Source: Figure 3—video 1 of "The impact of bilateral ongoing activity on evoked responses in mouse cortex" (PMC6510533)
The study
The authors image voltage or calcium signals through the skull over the dorsal part of both cortical hemispheres in awake, head-fixed mice. The mice turn a wheel to report whether a grating is on the left or right. The authors ask how ongoing activity relates to responses evoked by the stimulus.

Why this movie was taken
It shows single example trials from one mouse expressing a calcium indicator (GCaMP6 in neurons; exact line not stated), with a grating in the left monocular visual field. The mouse must hold the wheel still for at least 500 ms before the stimulus. Left panel: map of both hemispheres, colour giving fluorescence change from -10% (blue) to 10% (red). Top right: face and eye cameras. Below: traces of wheel velocity, licks and visual stimulus; the dashed vertical line probably marks the current time. Title cards name the trial (e.g. "Figure 3C trial ii"). Imaging was 35 Hz per channel; playback speed is not stated and no clock is visible in the frames supplied.

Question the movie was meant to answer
What does activity in the two hemispheres look like on single trials before and after a stimulus appears on one side?

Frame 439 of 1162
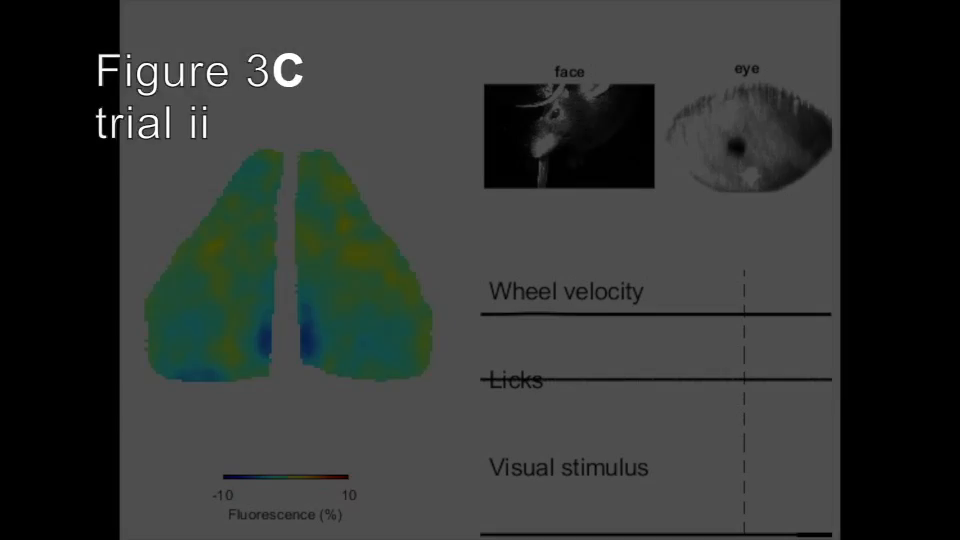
Neurons across the dorsal cortex of both hemispheres carry GCaMP6, which brightens when spiking lets calcium in, so each point on the map sums many cell bodies and their neurites. Motor and frontal areas lie toward the narrow front, somatosensory cortex in the middle, visual cortex at the back and retrosplenial cortex beside the posterior midline. Visual pathways are known to cross: in a similar wheel task, a grating drives contralateral primary visual cortex about 50 ms after onset, then higher visual and frontal areas, with widespread bilateral activity before a turn (PMC8324299). A grating in the left monocular field should therefore first drive right visual cortex. The trial asks how that one-sided response combines with activity already under way.

At present the mouse appears to be waiting quietly: wheel, lick and stimulus traces are flat at the dashed line and in the short stretch drawn ahead of it. The thick segment under the stimulus trace is probably a scale bar. Its cortex is not silent. Retrosplenial activity is well below reference on both sides, visual cortex is mildly low, and patches in more central, probably somatosensory, cortex are slightly raised. This rough mirror symmetry suggests shared bilateral drive, through the callosum or common subcortical input, although blood-volume changes near the midline vessels could contribute. One frame cannot show how the pattern is evolving.

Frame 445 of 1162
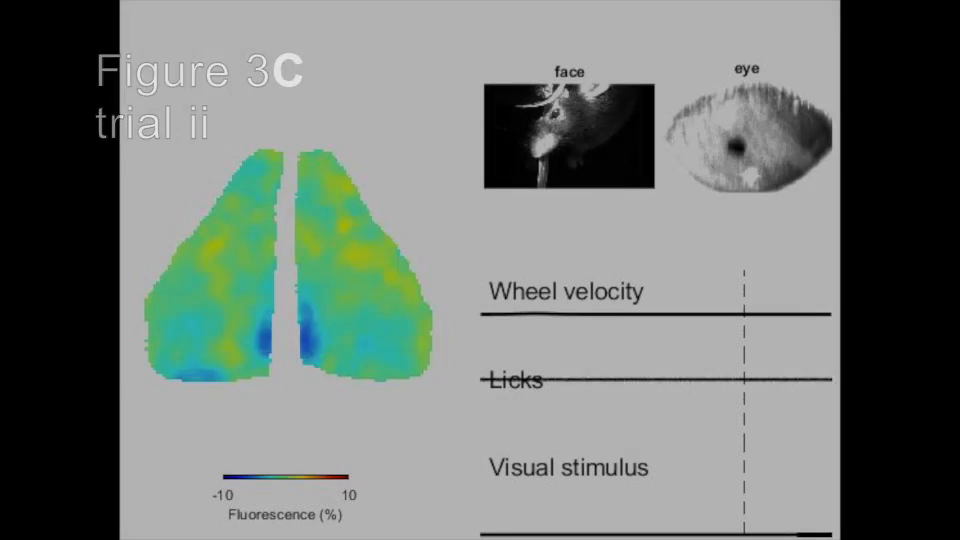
The cortex shows no new activity here. The whole picture brightens as the title fades, while the pattern of GCaMP6 signal, the pupil, the face and the traces all stay as they were. The display is still holding a single recorded map, which at 35 Hz covers only about 29 ms, so this stillness says nothing about how stable the neurons' activity is.

The clearer view does show that the pre-stimulus state is only partly symmetric. Retrosplenial cortex is low on both sides, but the right hemisphere has more raised patches in its frontal and central areas, and the back edge of left visual cortex is low without an equal match on the right. These differences precede any visible stimulus, so they probably reflect ongoing activity, with some contribution from blood volume or noise possible. A later response in right visual cortex has to be judged against this uneven starting point.

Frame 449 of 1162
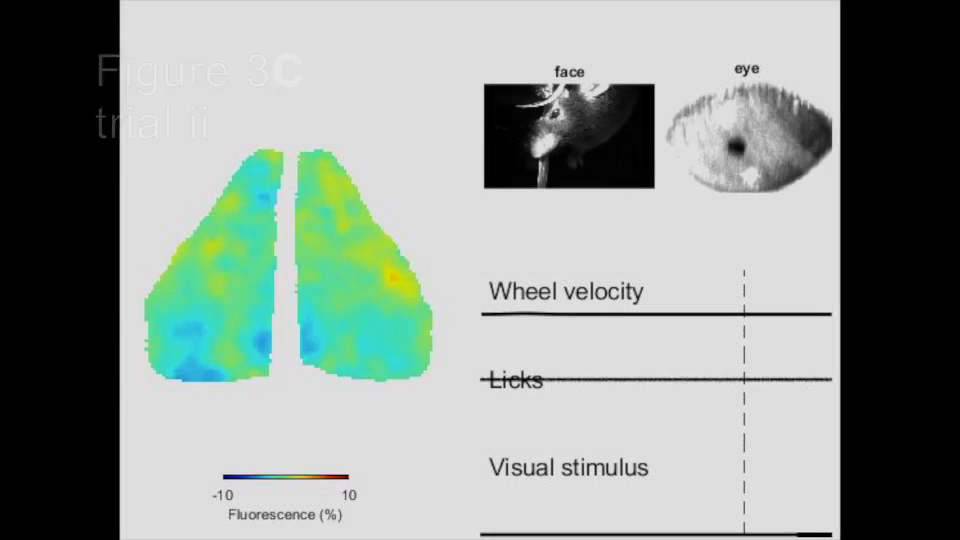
The resting cortex shifts its pattern slightly with no visible stimulus or movement. Retrosplenial cortex recovers part of the way toward reference on both sides at once, while left visual cortex falls a little further below it over a wider area. A lateral patch, probably somatosensory, rises in the right hemisphere as the raised patch nearer the midline weakens. These are changes in the GCaMP6 signal itself, not just the fading title.

The matched retrosplenial recovery fits a shared bilateral input, while the other changes look more local. This is one map-to-map step, about 29 ms at 35 Hz, and most areas change by only about 1% or less, so I cannot tell a lasting change from momentary fluctuation or noise. So short a step makes slow blood-volume drift an unlikely main cause, though heartbeat pulsation near the midline vessels could contribute. Right visual cortex stays mildly low, with no sign of a grating response.

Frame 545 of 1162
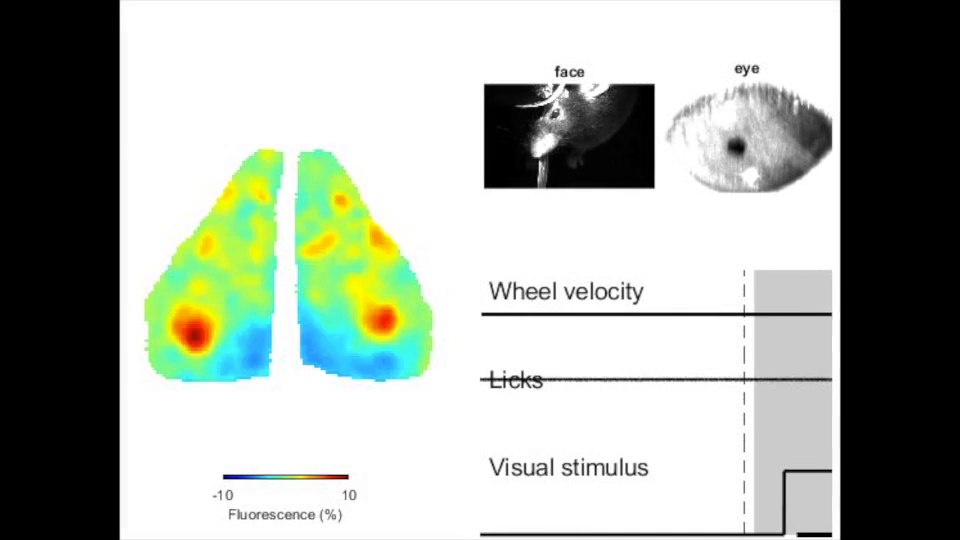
Both visual cortices burst into activity before the grating appears, so this event is ongoing activity, not a visual response. A focus in left lateral posterior cortex, probably visual, emerges first, but its mirror partner on the right follows within about one map (29 ms), and both peak together about 115 ms before onset, the right slightly weaker. The matched sites fit coupling through the callosum or shared thalamic input. Their near coincidence gives only weak support for transfer from left to right, and unequal strength could mimic the lead.

Earlier, a right frontal patch rose and faded within roughly 0.15 s without a left match, so not all ongoing events are bilateral. Retrosplenial cortex recovered briefly and has fallen again on both sides, along with posterior right visual cortex, which may include the region due to receive the grating. Wheel and licks stay flat, the face is still and the pupil looks unchanged, so no obvious behaviour explains the burst.

The thick segment below the stimulus trace stays fixed while the traces scroll, so it is a scale bar; by the 35 Hz map rate it spans about 100 ms.

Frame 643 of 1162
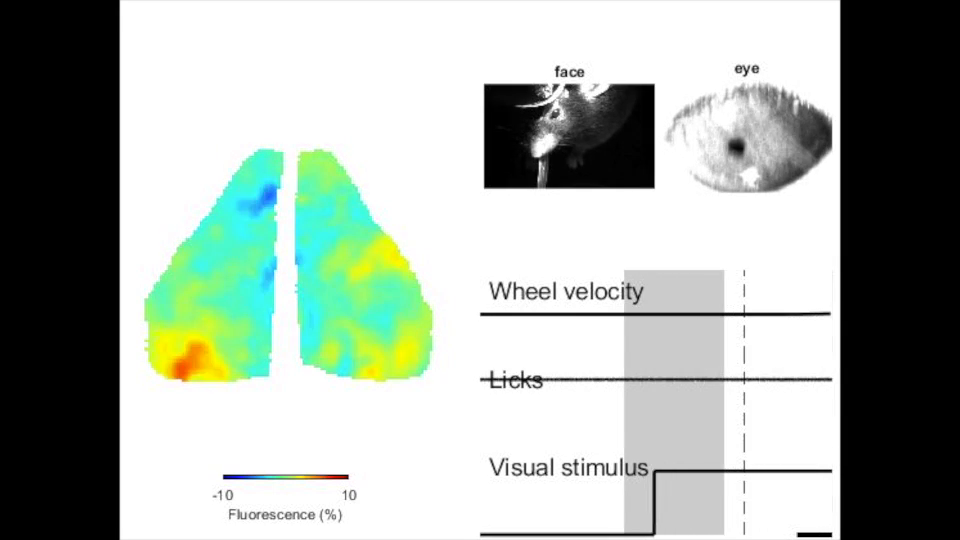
Ongoing activity carries straight through the grating's arrival, so the cortex shows no clean one-sided response. Before onset, both lateral foci fade and activity shifts to the rear edge of visual cortex, strongest on the left. This could be a travelling wave or neighbouring areas firing in turn. By onset, right posterior visual cortex has already swung from low to mildly raised, too early to be caused by the grating.

The left side then falls while a band along the right posterior edge persists and peaks modestly, at about 4% some 140-170 ms after onset, briefly making the contralateral side stronger. Side and delay suit an evoked response to a left-field grating. However, the band sits close to the mirror position of the left activity that preceded it, and further lateral than the focal right response in the trial shown before this one, so it could equally be the right-hand, later part of the same ongoing wave. Left visual cortex, ipsilateral to the grating, then rises again as the right weakens, which suggests the fluctuations continue.

Wheel and licks remain flat at the dashed line, so overt turning does not explain these changes. A slight wheel deflection lies just ahead.

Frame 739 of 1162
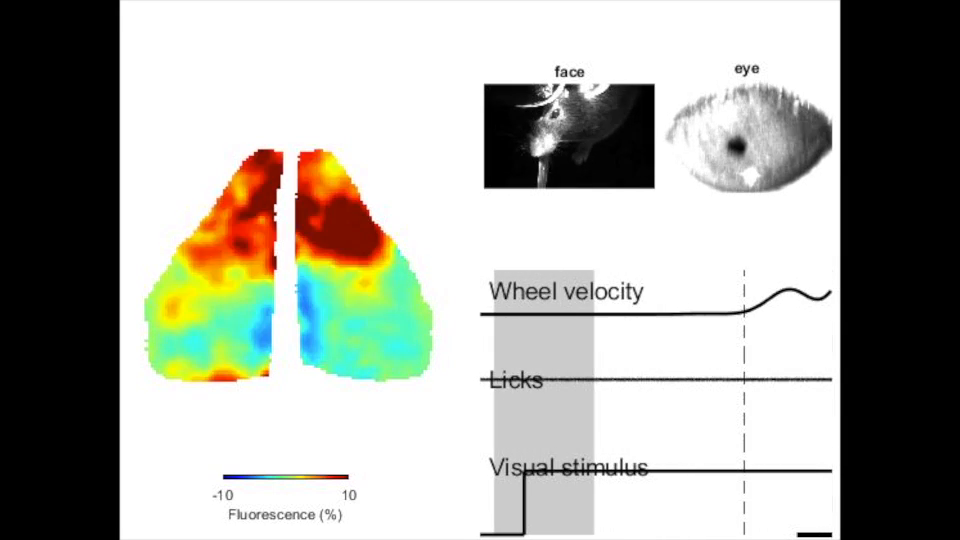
The mouse's frontal and motor cortex now activates strongly on both sides as the wheel begins to turn, so the dominant event is linked to action rather than vision. The earlier left visual activity fades first, apart from its rear margin. A small right lateral focus, in higher visual or neighbouring somatosensory cortex, then rises about 0.4-0.45 s after onset while left visual cortex dips. Its side fits late sensory processing of the grating, but ongoing fluctuation could also produce it.

Patches next appear near the midline and in lateral cortex of both hemispheres, then merge into a frontal surge that is already strong about 0.54 s after onset, some 60-90 ms before the main wheel acceleration. Because GCaMP6 lags spiking, this would suit motor preparation. However, the face camera shows the animal is already stirring one to four maps before the surge, ahead of the wheel, so the surge cannot be called purely preparatory: facial movement, arousal and limb commands may all feed it. The right frontal focus saturates the scale over a wider area, consistent with lateralised drive, while retrosplenial cortex falls bilaterally and most visual cortex sits near reference. The surge is therefore not a uniform brain-wide rise. Licks remain flat.

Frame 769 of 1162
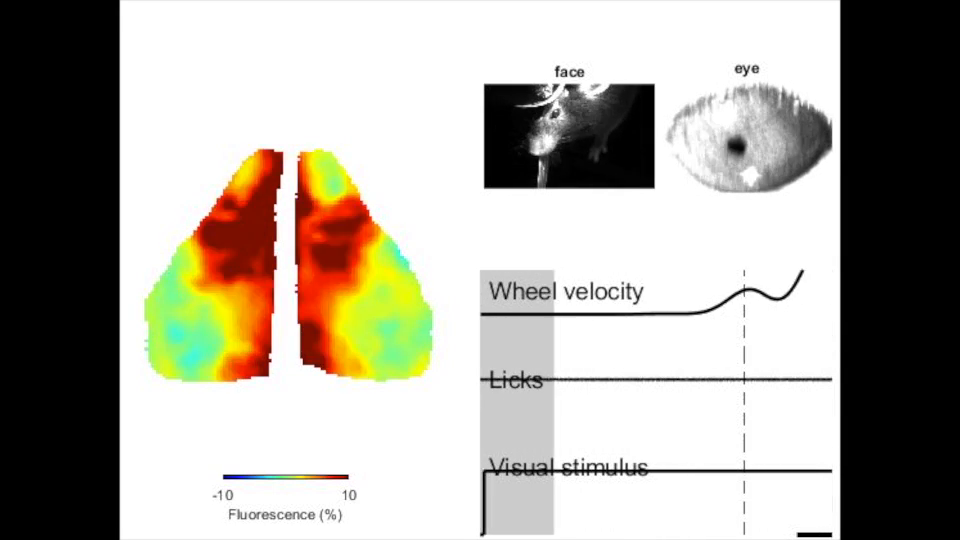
The movement-related activity now spreads to retrosplenial cortex on both sides as the wheel reaches its first velocity peak. Left frontal and motor cortex first fills in to match the right, so the earlier right bias was partly a lead in timing, which weakens my reading of sustained lateralised drive. Retrosplenial cortex then swings from well below reference to strongly raised, starting near its rear ends and joining the frontal activity along the midline. Frontal or cingulate input, or shared thalamic and arousal-related drive, could recruit it; the movie cannot separate these.

The surge is already breaking up in right frontal and motor cortex, and its anterolateral part returns to reference. Visual and lateral cortex rises briefly and mildly, then settles back, so the lasting recruitment is medial. The paw moves forward as the wheel turns, so feedback from the limb may now add to the motor command. Such fast brightening fits calcium better than blood volume, though brain motion could contribute. Licks stay flat.

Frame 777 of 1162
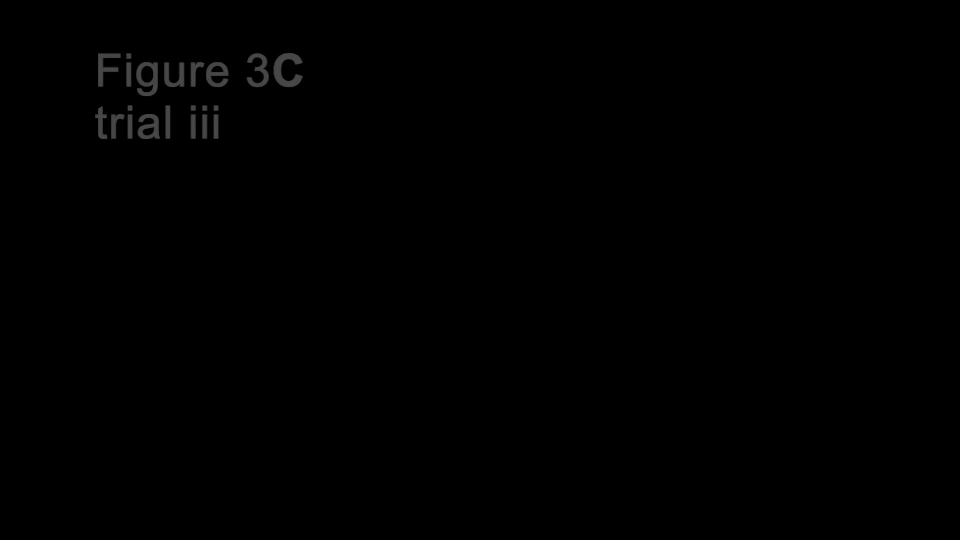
The cortex is out of view here: the recording cuts to a title card for trial iii, so the blackness is an edit and not a loss of neural activity. The trial just shown stops while frontal, motor and retrosplenial cortex are still strongly active on both sides, at the wheel's first velocity peak and before the second acceleration already drawn ahead of it. Whether the medial surge faded, followed that acceleration or gave way to activity tied to licking therefore cannot be known from this movie.

The next map will come from a separate trial, probably in the same mouse, so any jump in pattern across the cut is not a change over time. It offers a useful test: activity driven by the grating should recur in right visual cortex at a similar delay after onset, whereas ongoing fluctuations should differ in place and timing, and the frontal and retrosplenial surge should follow the wheel.

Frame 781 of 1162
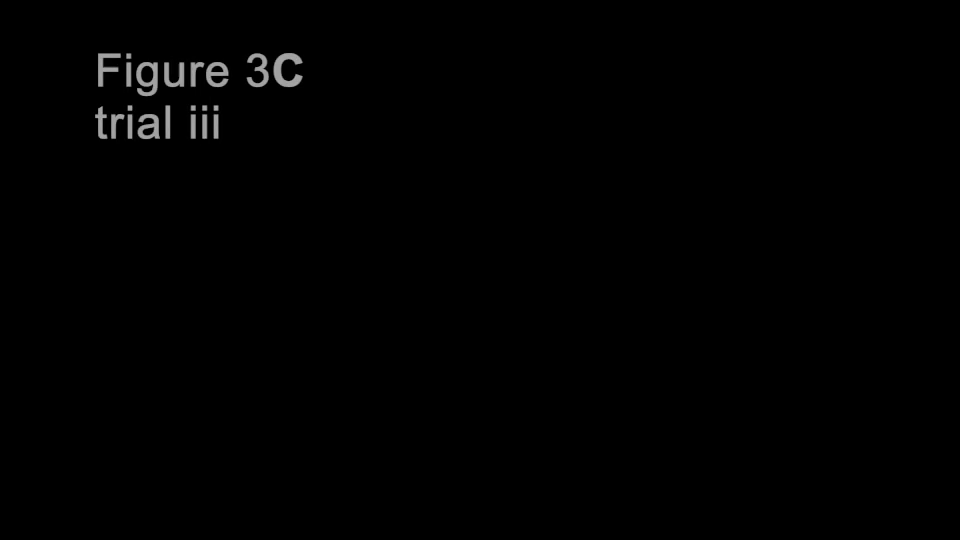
The cortex is still out of view: only the title for trial iii brightens, so these frames carry no information about neurons, pupil, wheel or licking. The fade belongs to the edit, and no recorded brain time can be read from it.

The gap therefore cannot tell us how the frontal and retrosplenial surge ended, nor what state the cortex was in as the next trial began. Because the task requires the wheel to be still for at least 500 ms before the grating, trial iii should open with a quiet animal, but trial ii showed that a still mouse can have strong bilateral bursts in visual cortex. The starting pattern of trial iii thus has to be read afresh, before any rise in right visual cortex is credited to the grating.

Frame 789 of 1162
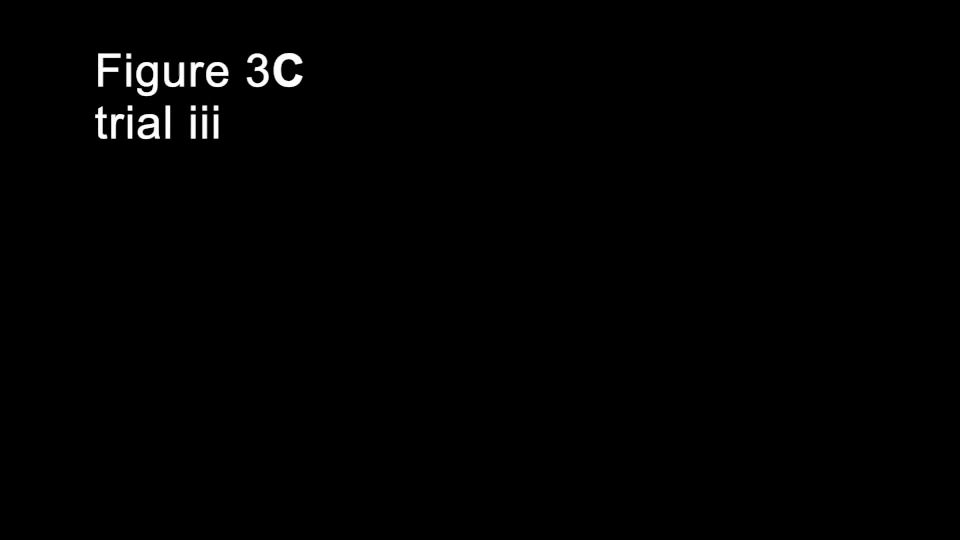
The cortex and the mouse remain out of view while the trial iii title reaches full brightness, so this interval adds nothing about neural activity, pupil, wheel or licking. No recorded brain time can be assigned to it, and the state in which trial iii begins is still unknown.

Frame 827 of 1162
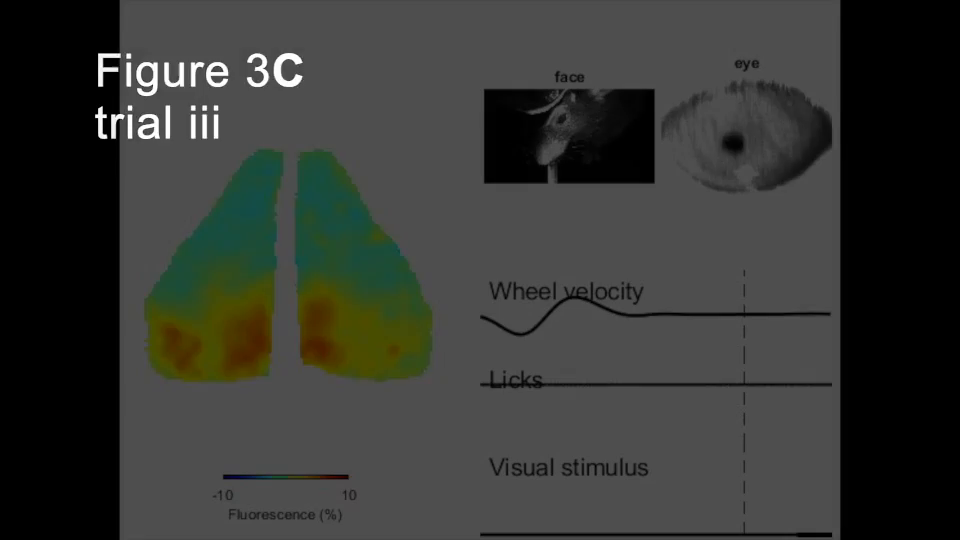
Trial iii opens with the back of the cortex already active in both hemispheres and no grating yet: retrosplenial and medial visual cortex are well above reference, while frontal and motor cortex sit slightly below it. This is nearly the reverse of trial ii's start, when retrosplenial cortex was low, so a still mouse can await the grating in very different cortical states.

The wheel swung one way and then the other shortly before, and has since been flat. The retrosplenial signal may therefore be partly an after-effect of movement, as trial ii's surge reached that area during turning. Slow GCaMP6 decay or a delayed blood-volume change could prolong it, but spontaneous activity would look the same in one frame.

A lateral focus, probably in visual cortex, is strong on the left and only small at the mirror site on the right. The right hemisphere, contralateral to the coming grating, thus starts mildly raised, which must be discounted when judging any evoked rise. Licks are flat.

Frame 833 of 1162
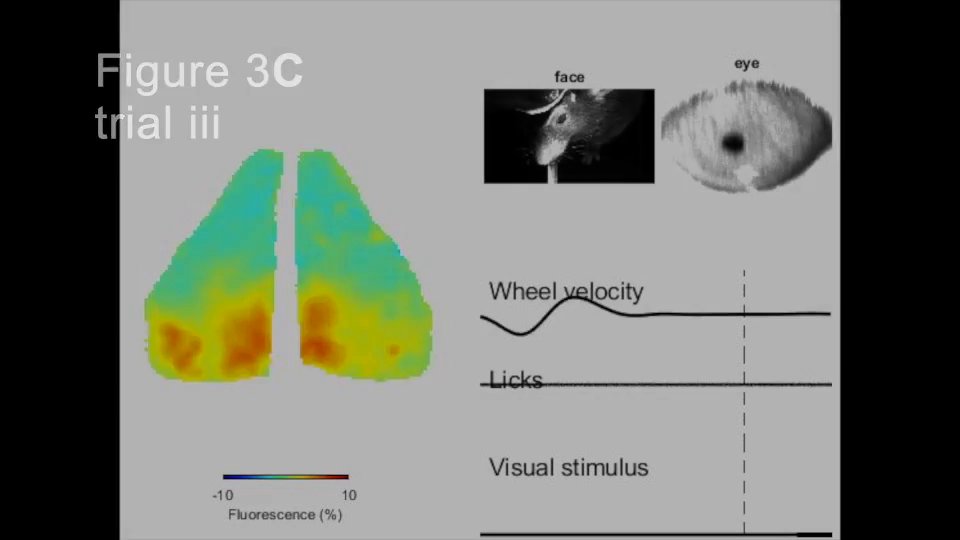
The cortex shows no new activity over this interval. The whole picture brightens as the title fades, but the GCaMP6 pattern, pupil, face and traces stay fixed because the display is still holding one recorded map. The persistence of the posterior signal therefore does not tell us whether those neurons are still firing or their calcium is decaying.

The clearer view confirms that retrosplenial and medial visual cortex are raised on both sides, while visual cortex further out is moderately stronger on the left, about 5% against 3-4% on the right. Medial areas may share a bilateral drive, with a more local influence adding to left lateral cortex. Frontal and motor cortex is mostly slightly low, apart from faint raised spots on the right that could be noise.

The stimulus and wheel traces stay flat through the stretch ahead of the dashed line, roughly a quarter of a second, so neither the grating nor a turn is imminent within that window. The next changes in this map should therefore begin as ongoing activity.

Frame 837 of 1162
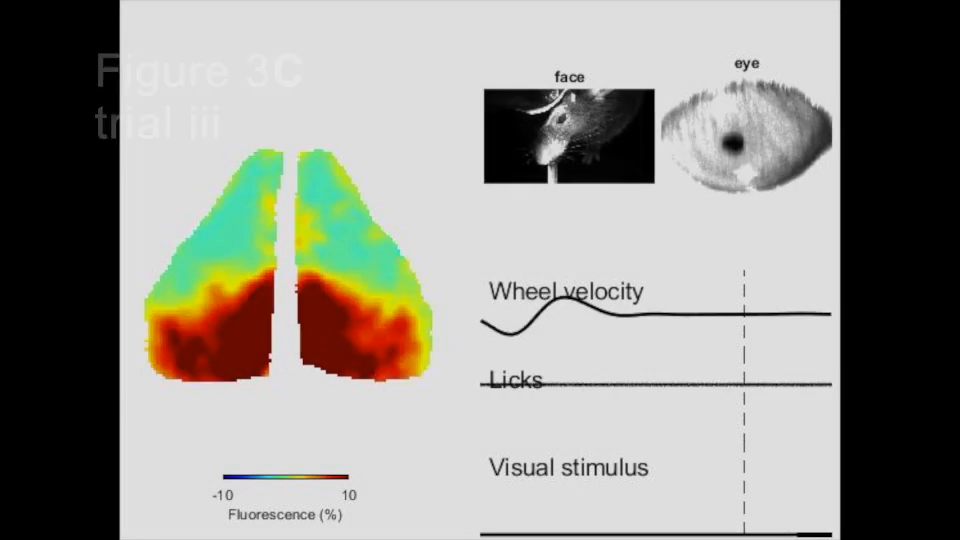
Retrosplenial and visual cortex in both hemispheres surge together with no grating, so this is a large burst of ongoing activity. The GCaMP6 signal climbs from moderately raised to the top of the scale across most of the posterior cortex in one step, while the traces advance only slightly. So abrupt a rise suggests many neurons firing together and makes slow blood-volume change an unlikely main cause. It also weakens my earlier idea that the signal was a decaying after-effect of the wheel movement, though a delayed rebound remains possible.

The burst engulfs the separate medial and lateral foci, and right lateral visual cortex rises too but stays less uniformly strong than the left. Shared thalamic or callosal drive could produce this near symmetry. Anterior cortex stays near reference except for mild patches beside the midline, probably medial motor or cingulate areas linked to retrosplenial cortex. Wheel and licks are flat and the pupil looks unchanged, so no obvious behaviour accompanies it.

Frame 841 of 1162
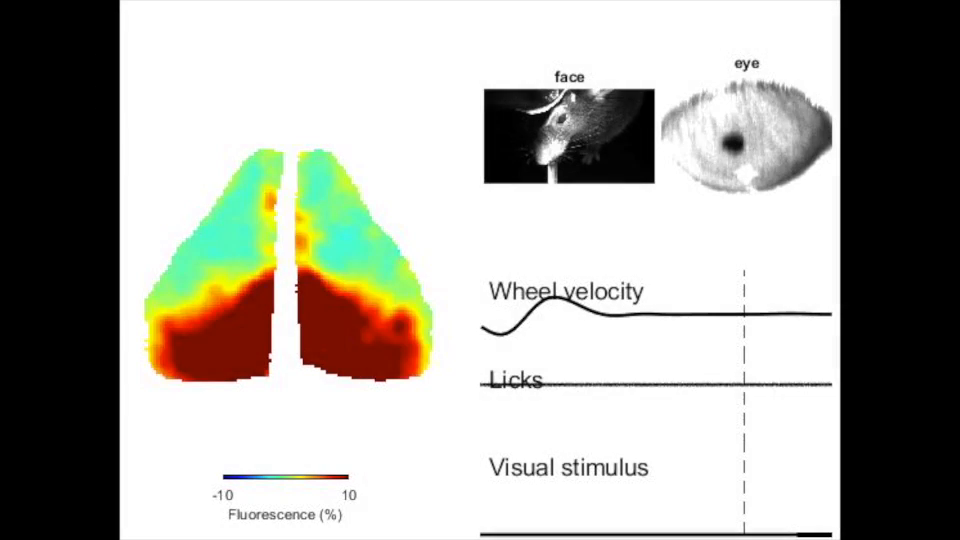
The ongoing burst is still growing and now recruits nearly all of visual and retrosplenial cortex on both sides, with no grating yet. Right visual cortex, which lagged in its lateral part, fills in to the top of the scale, leaving only patchy gaps near a small focus at its anterolateral edge, probably in a higher visual area. The left's lead was therefore at least partly one of timing, as with the frontal surge in trial ii, though the clipped scale could now hide a remaining difference in strength.

Small midline patches farther forward also strengthen on both sides, at slightly different levels, consistent with known links between retrosplenial and cingulate or medial motor cortex. More lateral motor and somatosensory areas stay near or slightly below reference, so the burst respects a posterior–medial network and is not a brain-wide brightness change. Wheel and licks remain flat and the pupil looks unchanged, which again argues against overt behaviour as the cause.

